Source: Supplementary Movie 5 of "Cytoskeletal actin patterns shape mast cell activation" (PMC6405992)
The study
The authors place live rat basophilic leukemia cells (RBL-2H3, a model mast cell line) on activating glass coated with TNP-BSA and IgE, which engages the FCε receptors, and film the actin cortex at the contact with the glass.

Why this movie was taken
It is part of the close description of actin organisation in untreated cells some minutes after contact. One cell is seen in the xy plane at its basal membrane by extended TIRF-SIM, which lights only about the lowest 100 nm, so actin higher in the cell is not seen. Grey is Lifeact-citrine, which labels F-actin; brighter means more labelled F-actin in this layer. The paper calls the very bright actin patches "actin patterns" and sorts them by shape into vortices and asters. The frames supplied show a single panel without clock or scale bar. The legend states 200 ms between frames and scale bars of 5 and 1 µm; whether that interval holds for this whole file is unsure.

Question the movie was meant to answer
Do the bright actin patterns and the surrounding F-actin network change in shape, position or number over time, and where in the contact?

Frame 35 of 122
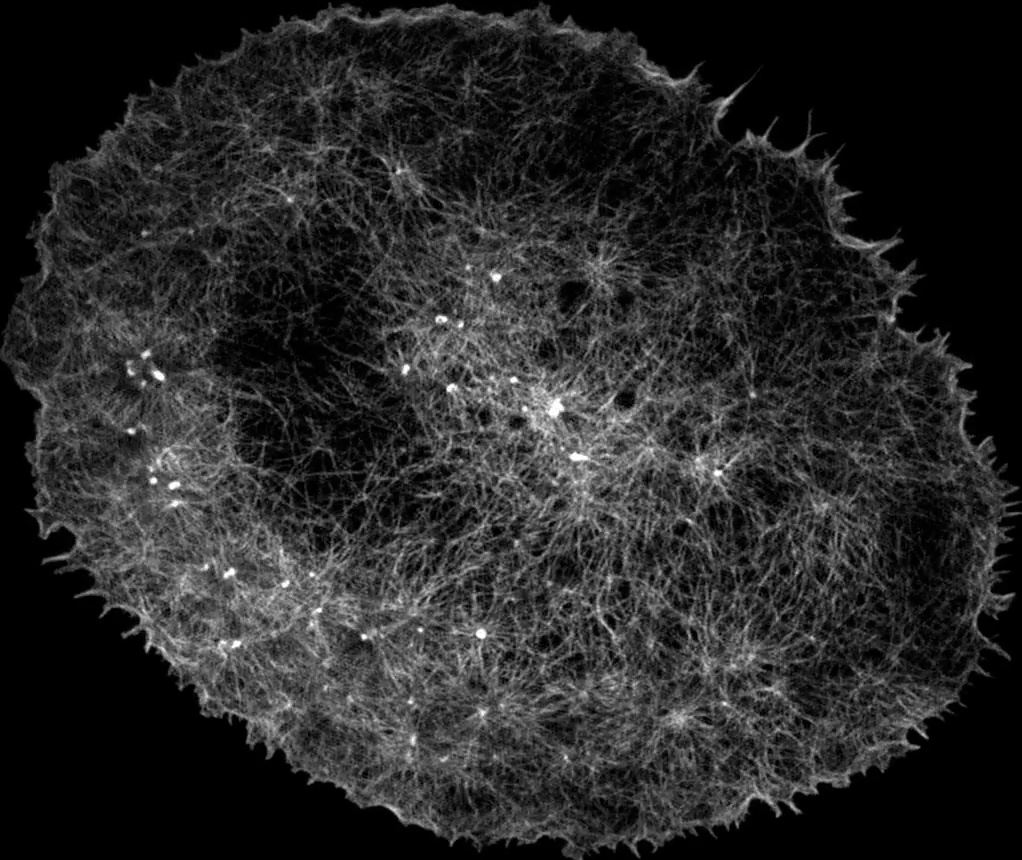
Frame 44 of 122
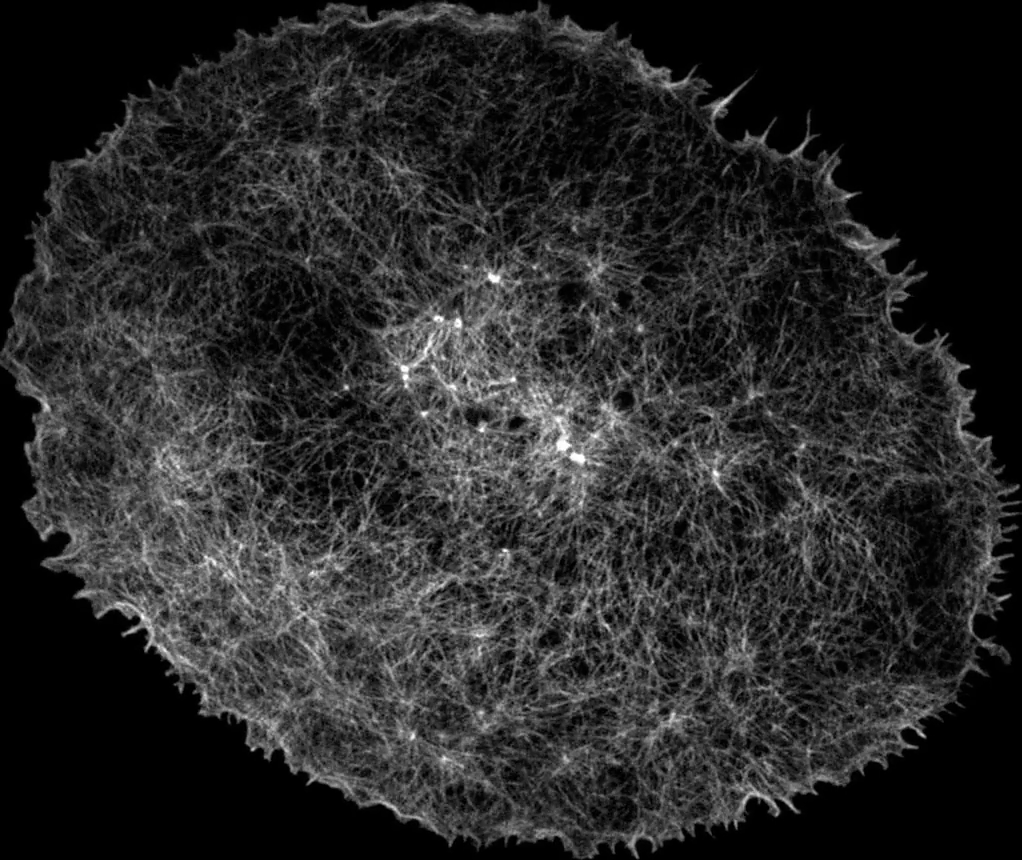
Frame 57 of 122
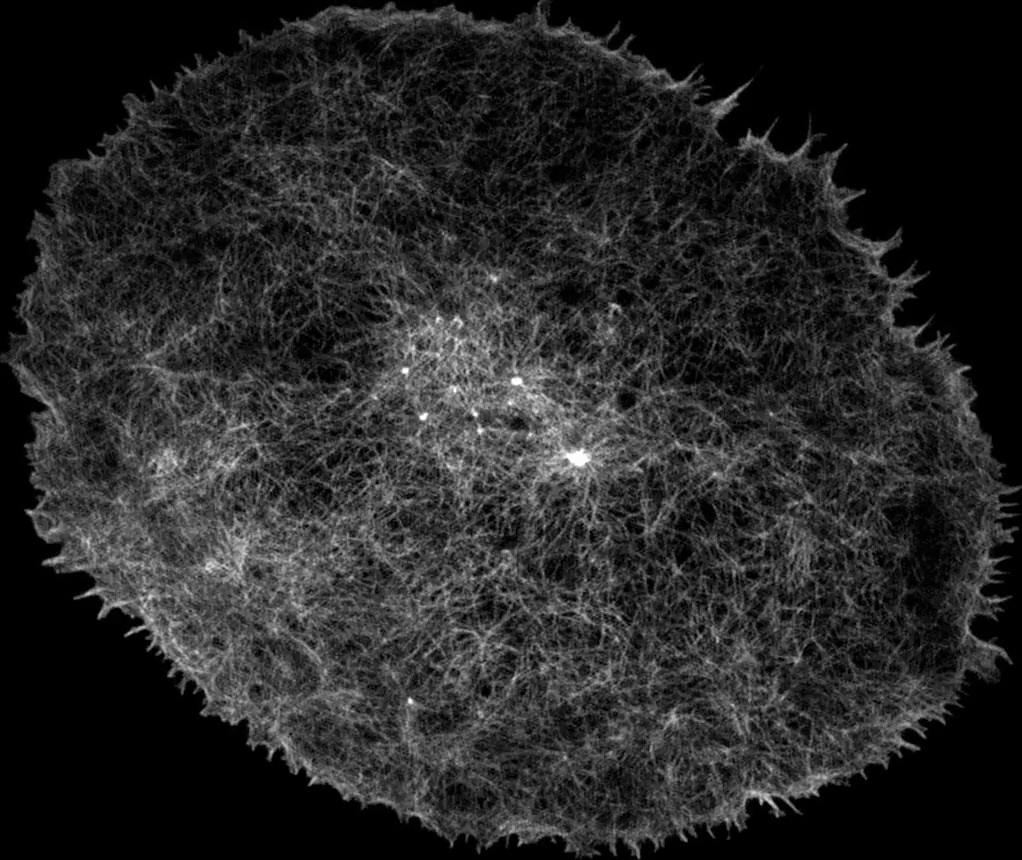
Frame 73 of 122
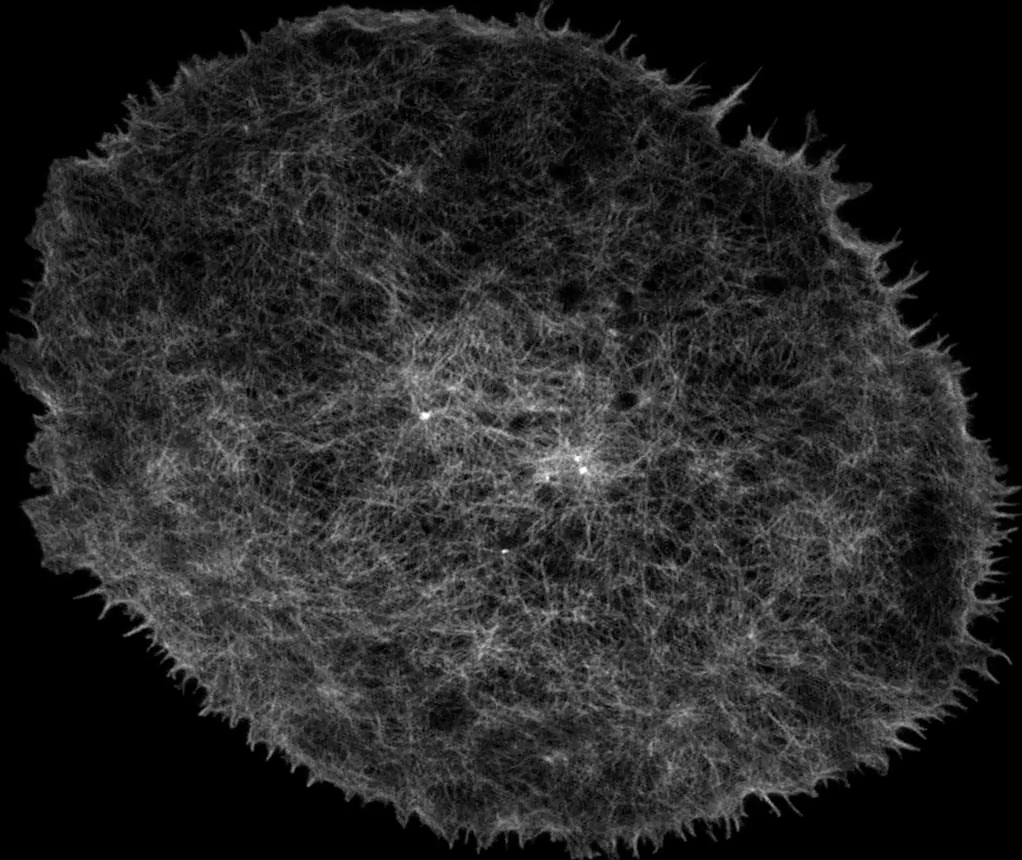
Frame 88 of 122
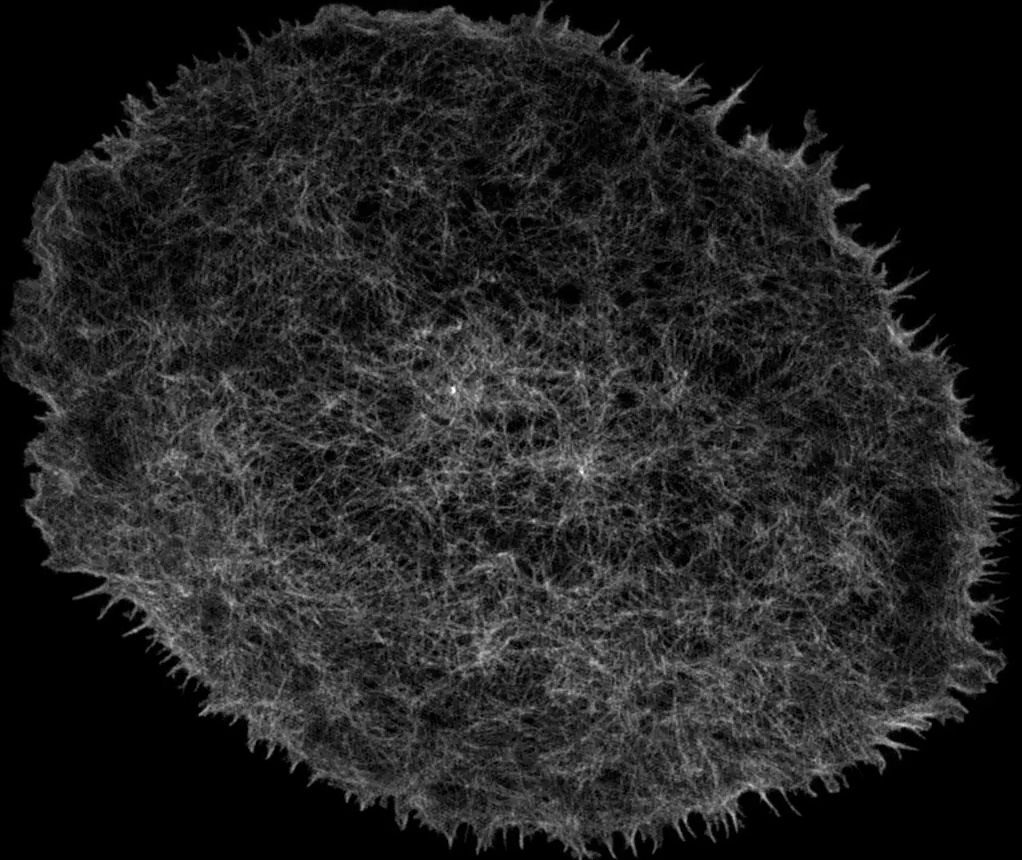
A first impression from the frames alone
One cortical site hosts actin assembly almost throughout the film and is reused after its core disappears. Seen: a focus appears here at frame 32 and stays put as a neighbour joins it. The site is a ring at 49-52, a solid aster at 56-57, elongated at 59, double at 66-73, and a small core at 80-88. The core is lost by about 91, yet filaments converge at the same place around 108-115, and a weak convergence is still visible at 118-122. Neighbouring foci come and go meanwhile. Inference: the site outlives any one F-actin structure, so a membrane-linked cue (receptor cluster, residual nucleator, adhesion or crosslinked remnant) may hold the memory. Caveat: a straight horizontal streak crosses the same level late in the film, and frame 111 is hazier, but the convergence remains in the sharper frame 115.

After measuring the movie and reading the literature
Actin foci sometimes return to old spots
On the underside of an activated mast-cell-like cell, one actin spot dims and later brightens weakly near the same place, but it is really two neighbouring spots, and across the cell only 108 of 771 dimmed spots came back, slightly more than among comparably dim spots nearby.

After FceRI engagement the RBL cortex rebuilds itself with bright actin foci. The reader proposed that one central spot hosts repeated assembly and so outlives any single actin structure. What would hold such a memory cannot be tested here: the movie has one channel and an unsure clock.

The pixels support part of the observation. The cell hardly moves and no splice or freeze was found. But the "site" is two neighbouring cores: one at (580,457) in frames 30-66, then one about 0.5 um lower from 68 to about 92. The lower core dims in 93-107 and a weak brightening returns within about 5 px in 108-122, its contrast going from the 97-98th percentile to 77-84 and back to 96-99. Radial order there stays near the 98-99th percentile in the gap, even without the streak direction. That suggests the core faded while its mesh remained. Against this, the same measure reads only 36-69 in frames 57-73, when an aster is obvious, and by eye frames 93-98 show no clear aster.

The spot is not exceptional. The whole mesh keeps its layout (correlation 0.46 between frames 74-90 and 108-122, near zero when shifted), stronger foci exist, and about seven places make the same dip and return.

Across this cell 108 of 771 lost foci return, 14.0%, against 3.6% of dim neighbours. Matching the gap brightness raises the control to 9.8%. The excess of about 4 percentage points is also positive at the short gap in Movies 1, 6 and 9; at the longer gap only Movie 9 excludes zero, and the longest gap in the main movie is unresolved. Foci overlap in time, so the intervals are optimistic. In Movie 6 Arp2/3 lingers where actin dimmed, but is lower, not higher, at places that return.

Best reading, inferred at about 55%: residual F-actin biases where actin gathers again. Chance explains this single site nearly as simply. A receptor or adhesion cue remains possible; the supplement says FceRI clusters become immobile centrally.

I found no count of re-used positions in the paper. Fig 2i uses this movie, about frames 12-22, for another focus. The idea is known: podosome cores return to about 17% of stable integrin sites (PMC4179490), and mast-cell Arp2/3 puncta recur at non-moving loci with roughly uniform probability (PMC11378572). Imaging FceRI, integrin or N-WASP with Lifeact would decide, comparing marked and unmarked spots of equal residual F-actin.

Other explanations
1. Chance in a dense mesh, for this one site. For: gap-matched spots fire at 6-10% and about seven places pass the same criterion. Against: cell-wide excess. About 20%.
2. A membrane cue (FceRI cluster, adhesion, N-WASP) re-nucleates actin. For: excess left after matching; the supplement says FceRI clusters end up immobile centrally. Against: untested here; excess at the longest gap unresolved. About 15%.
3. Residual Arp2/3 marks the site. For: in Movie 6 Arp2/3 contrast at lost foci exceeds control (0.357 against -0.053). Against: it is lower at sites that return (0.246 against 0.374; longer gap -0.035 against 0.219); bleed-through not excluded; one cell. About 5%.
4. Streak or SIM reconstruction artefact. For: a horizontal band near y 470 is visible in late means and may add brightness. Against: radial order survives removal of horizontal sectors. Raw TIRF data were not available, so a fixed-pattern contribution was not excluded. About 5%.

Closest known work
Nearest: PMC4179490 (opened in passages). In dendritic-cell podosomes a long-lived beta2 integrin array hosts repeated core formation, with about 17+-3% of sites seeing cores return. Same: actin cores return to a place in a minority of cases. Differs: adhesion podosomes with integrin shown; here RBL foci, no marker, small excess.
PMC11378572 (opened in passages): mast cells; Arp2/3 puncta go through recurrent assembly and disassembly, loci do not move, and puncta probability is roughly uniform except at the edges. Same: recurrent non-moving puncta. Differs: cortical waves; uniform probability speaks against privileged spots.
PMC5316839 (opened in passages): vortices, stars and asters in HeLa cells; Arp2/3 residence at asters about 20 s; no re-use in the passages read.
PMC10202956 (not opened; abstract): podosome oscillations and waves.
Left as new: only a gap-matched return rate for these RBL foci in four cells.

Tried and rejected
Rejected: drift or splice as cause; a single fixed site, since two positions lie 12 px apart; uniqueness of the site. Not supported: complete loss before re-firing, with the caveat that the radial measure misses the aster of frames 57-73; Arp2/3 as the stored mark in Movie 6. Streak as sole cause: unlikely. The unmatched control inflates the effect (3.6% against 9.8% when gap-matched). The first recurrence script returned nothing and was rerun.

